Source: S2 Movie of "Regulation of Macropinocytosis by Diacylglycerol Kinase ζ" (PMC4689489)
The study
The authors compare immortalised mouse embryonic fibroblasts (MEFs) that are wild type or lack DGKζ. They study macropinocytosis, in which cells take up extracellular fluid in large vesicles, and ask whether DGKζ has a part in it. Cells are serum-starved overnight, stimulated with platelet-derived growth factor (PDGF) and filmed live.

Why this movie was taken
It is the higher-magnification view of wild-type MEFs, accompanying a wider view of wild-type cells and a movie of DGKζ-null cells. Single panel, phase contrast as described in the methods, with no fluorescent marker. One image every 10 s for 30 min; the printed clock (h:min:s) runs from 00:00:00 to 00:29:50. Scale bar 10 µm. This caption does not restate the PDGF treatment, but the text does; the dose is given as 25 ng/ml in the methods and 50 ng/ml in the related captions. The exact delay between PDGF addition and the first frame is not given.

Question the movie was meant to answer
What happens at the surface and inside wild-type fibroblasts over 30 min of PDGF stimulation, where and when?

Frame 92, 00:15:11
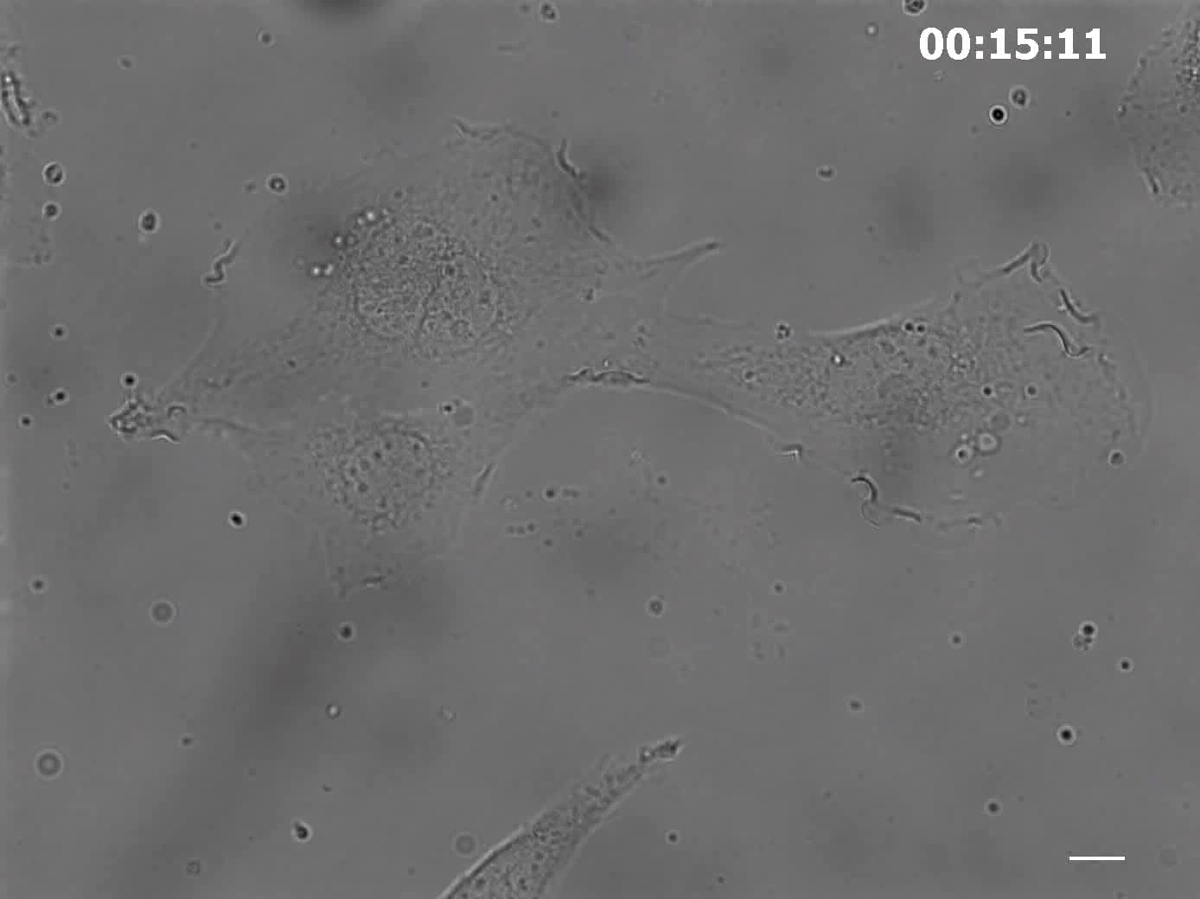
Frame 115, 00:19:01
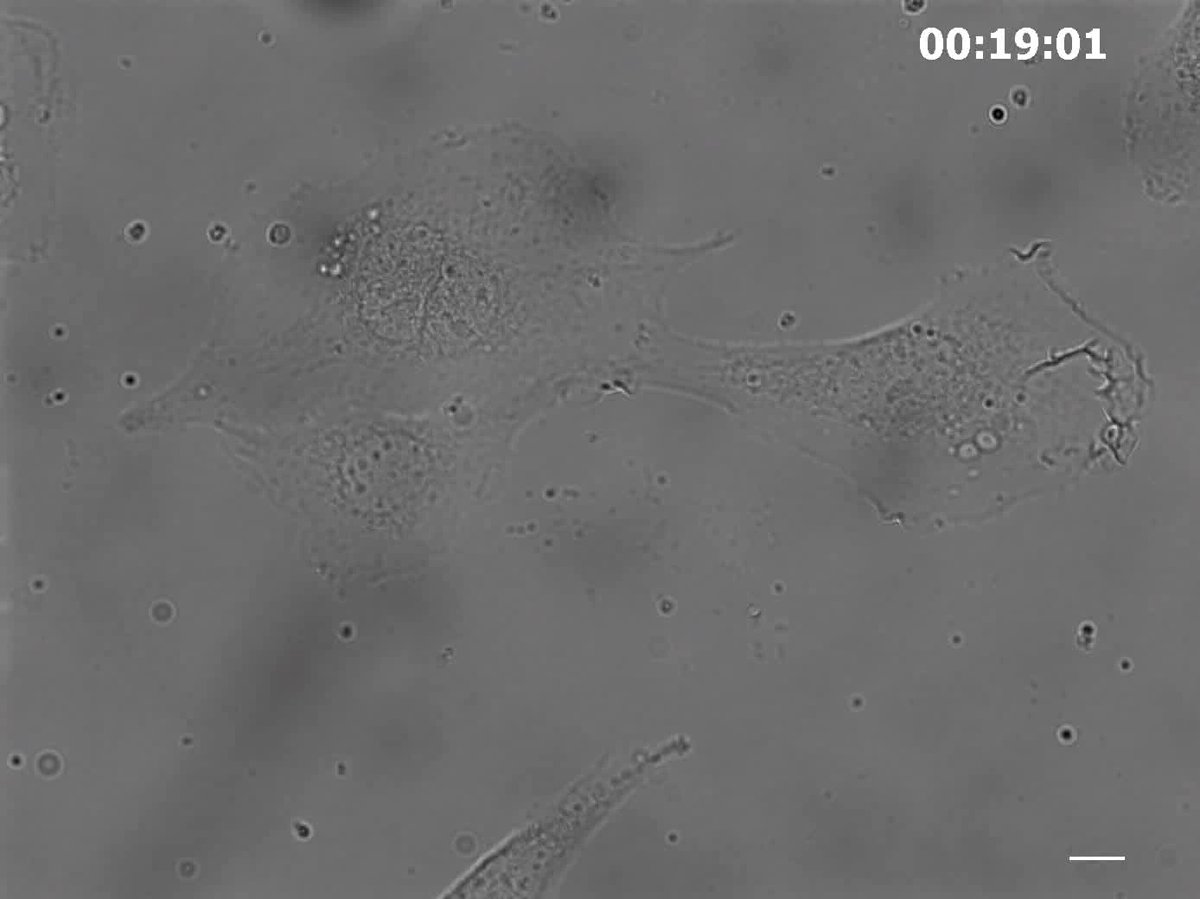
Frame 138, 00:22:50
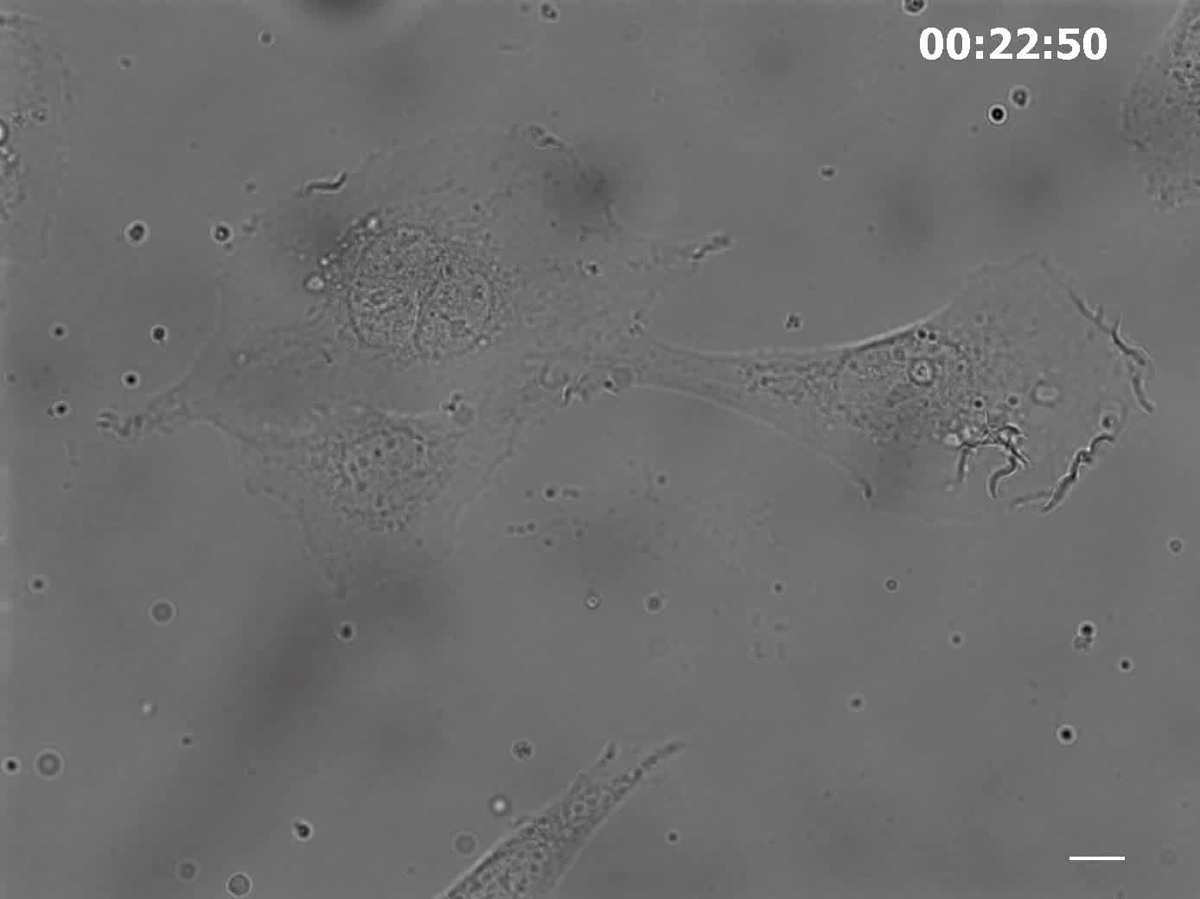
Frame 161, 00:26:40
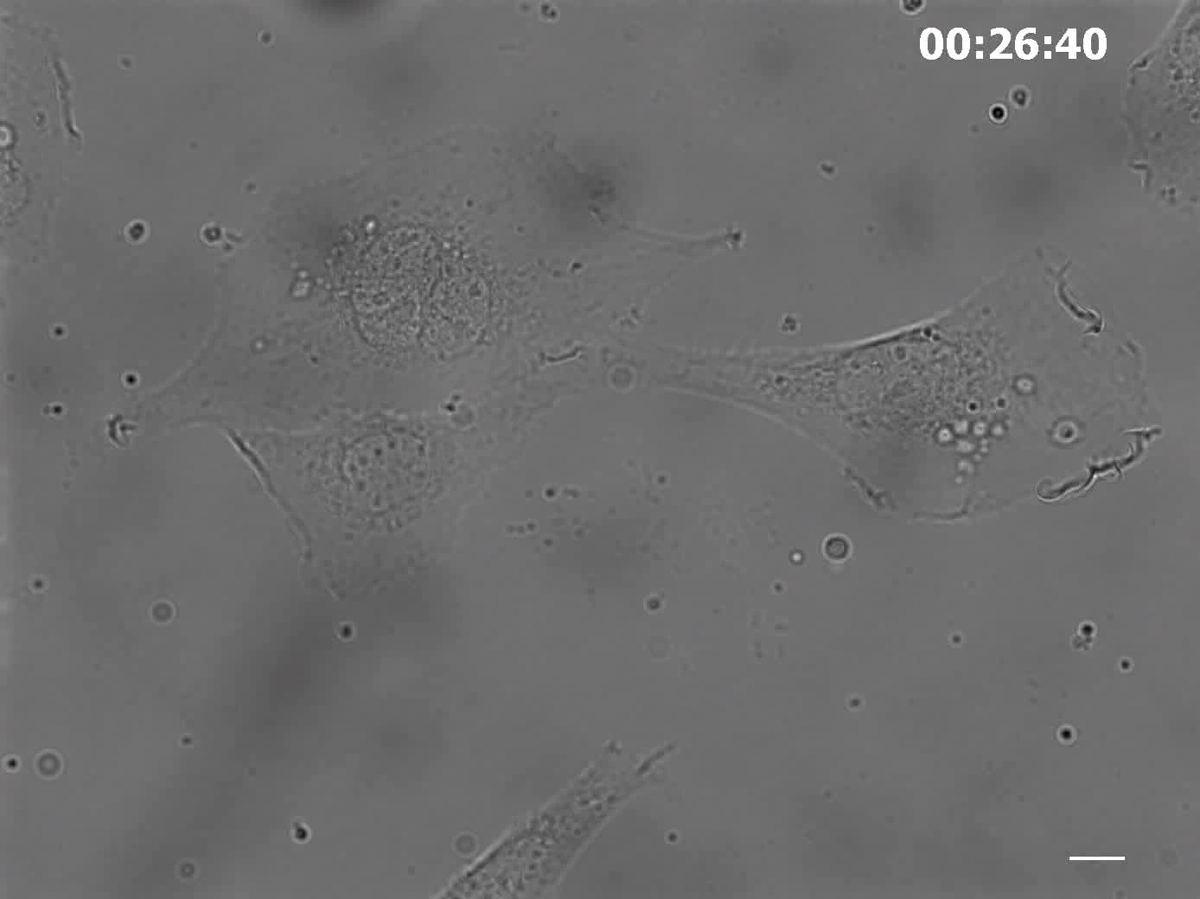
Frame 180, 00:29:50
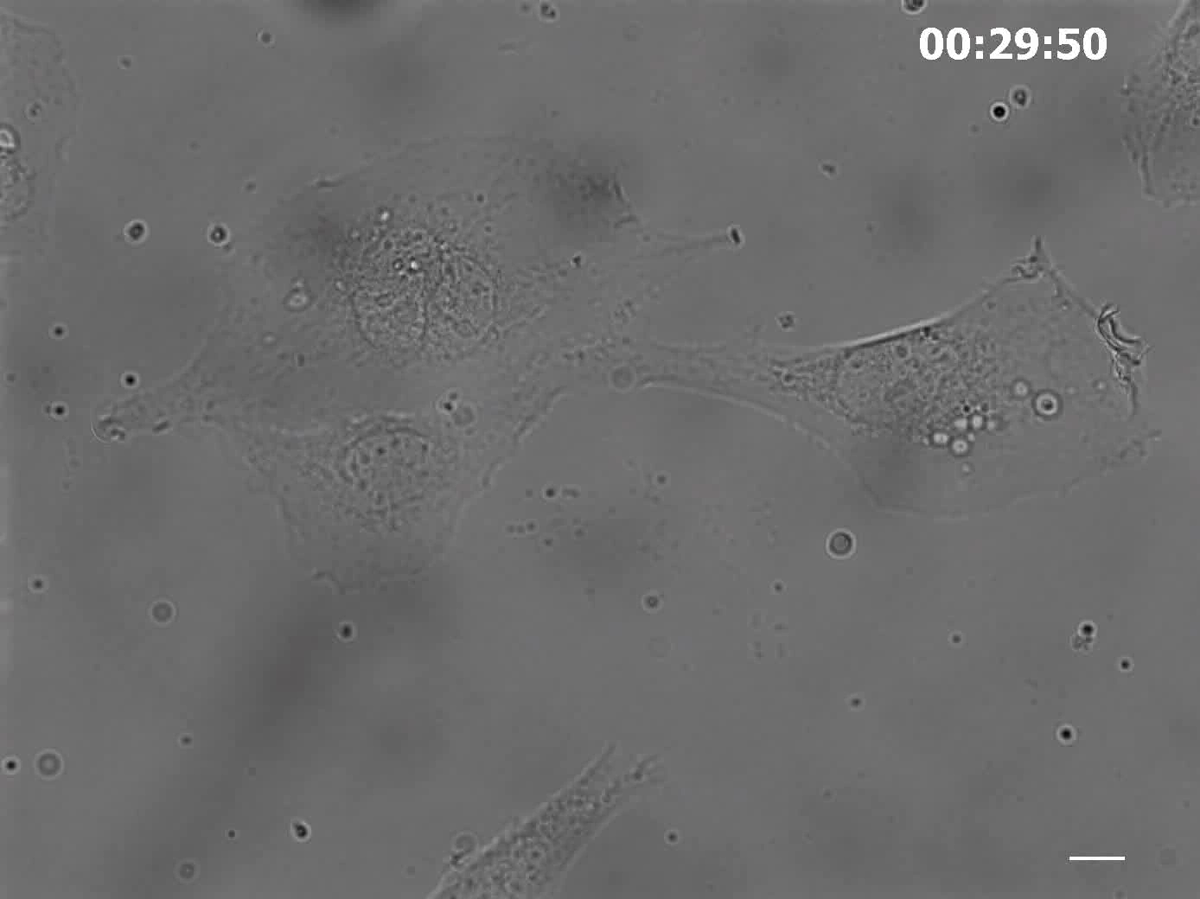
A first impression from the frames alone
Engulfed particle stays near the front for minutes after being surrounded, then moves inward at a nearly constant speed. Seen: folds surround the particle by about frame 113. The ruffle wave then moves 15-20 µm inward without it. The particle stays within a few µm of its capture site until about frame 138, and may slip slightly outward around frames 128-138 as the front rebuilds. It then moves about 7 µm (frames 138-161) and 6 µm (161-180), roughly 1.9 µm/min in both intervals. Inference: two phases, an enclosed but surface-coupled phase of about 4 min, then release or coupling to a transport system. The onset of inward motion may date scission better than fold closure does. Alternatively, the particle stayed in an open cup and retrograde flow carried the whole cup.

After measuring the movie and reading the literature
Captured particle waits, snaps inward, then creeps
In the one event that could be followed, a speck of debris caught by a fibroblast's ruffles stayed in a wide, irregular pocket near the cell front for 3 to 5 minutes; the pocket then tightened within one 10 s frame and moved inward in short bursts with slower drift between them, not at constant speed.

What this movie cannot show comes first: without an actin marker or a test of lumen access, neither sealing nor mechanism can be decided, and there is one event in one cell.

A PDGF-stimulated wild-type fibroblast catches a speck of debris, and its uptake can be followed without a label. The speck lies still until frame 90. The advancing edge then draws it back 3.9 µm within five frames, at 4.7 µm/min, and a ruffle grows from the point of contact. By frames 113-123 folds ring it. It sits on the outer rim of a circular dorsal ruffle, which contracts towards the cell centre and leaves it behind.

The first reader's pause is real. From frame 123 to 143, just over 3 min, there is no net inward motion. Counted from the first folds at 113 the delay is 5 min, with 1.5 µm of inward motion at frames 113-123. During the pause the particle shifts about inside a wide, dim, irregular outline some 8 by 6 µm across. A neighbouring particle-free vacuole moved inward meanwhile, so 1 of 2 tracked compartments paused.

The "nearly constant speed" is a product of sparse sampling. The coarse averages are reproduced as net displacement (1.90 and 1.97 µm/min), but bursts of 4.6-6.5 µm/min at frames 143-146, 152-156 and 163-165 alternate with drift of 0.8-1.7 µm/min. A three-burst description, chosen after seeing the track, fits far better than a line (BIC -103 against -24), though the third burst is weak. Stage motion and frozen video blocks do not account for the steps.

The departure has a visible mark. Between frames 143 and 144 the outline tightens, its apparent area falling from about 39 to 25 µm2. The area rebounds to 31 before shrinking to 19 µm2, and the rim becomes round and bright. A nearby ruffle fades at the first burst and another appears at the second, but not at the third, and the measured ruffle signal does not track the steps closely.

The best explanation, an inference at about even odds, is a new macropinosome held in the actin-rich front, then freed and squeezed inward, as published in RPE1 cells (PMC8590015). The main rival is a cup that stayed open until the snap. Whether motion onset dates scission is untested.

The source paper mentions a motile phase after closure but, in the passages read, not this event. Its Fig 1A uses this cell and shows the ringed particle at 26:40 without comment. The other phase movies are too low in magnification to test repetition.

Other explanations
1. The pocket was an open cup until frame 143, and the snap is its closure with fluid expelled (30%). For: wide dim outline, abrupt loss of about a third of apparent area at 143-144, adjacent ruffle fading. Against: a continuous rim from about frame 129, overlying folds gone by frame 125, area rebound to about 31 µm2. Needed test (lumen access) cannot be run.
2. Steady retrograde flow carrying a surface-attached cup or particle (10%). For: the mean of about 1.9 µm/min lies within the spread of a published surface-bead rate, 46.6 ± 23.3 nm/s (about 2.8 µm/min), so rate alone does not exclude it. Against: a 3 min halt, bursts, rounding; the dorsal ruffle moved inward without it.
3. Microtubule-motor transport producing the bursts (9%; may combine with the best explanation). For: inward, saltatory. Against: the first burst runs diagonally, partly along the edge (-1.8, +2.7 µm). Nothing marks microtubules, so untested.
4. Artefact: stage jump, dropped frame or frozen video blocks (under 1%). Fixed debris and granule gr1 do not jump; 4-10% of blocks are frozen per sampled frame and local pixels change in every frame.
5. Whole-lamella contraction: unlikely as main cause; vacA and gr1 do not move with the particle.

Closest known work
NEAREST: PMC8590015 (Phafin2, Nat Commun 2021; passages opened). Same - new macropinosomes irregular and squeezed near the surface, pushed into the inner cell as actin is removed, later round. Differs - RPE1 cells, fluorescent markers. Left as new: one label-free example with an enclosed particle, its pause, a one-frame tightening and uneven speed, none of which I saw in the passages read.
PMC5299216 (bead on Swiss 3T3 lamellipodia; passages opened): same - surface objects carried inward from a fibroblast edge, relevant to frames 90-95. Differs - poly-lysine beads on the surface, not enclosed.
PMC4689489 (source; passages opened): general maturation-then-motile sequence.
PMC8355319 (lattice light-sheet macropinosome formation): opened, but the keywords gave no match; only the abstract opening seen.
PMC3485219 (phagosome maturation in non-professional cells; passages opened): maturation delay by cargo, not motion onset.
PMC5719076, PMC9512794 (phagosome transport): not opened, abstract openings only.

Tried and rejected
Single-line speed: rejected. Constant speed after onset: rejected. Video-coding freeze, stage jump: rejected. Radial ring fit often locked onto the particle halo in frames 131-143, so a rim tracer was used instead; it failed at 137 and was unstable at 128. Ruffle signal outside the particle, read every second frame, is raised at 138-148 and 154-160, low at the third burst (1.8-2.0 at 164-166), and includes parts of the leading edge; it does not by itself support ruffle gating. Granule gr2 was apparently swapped by passing ruffles and is not used.

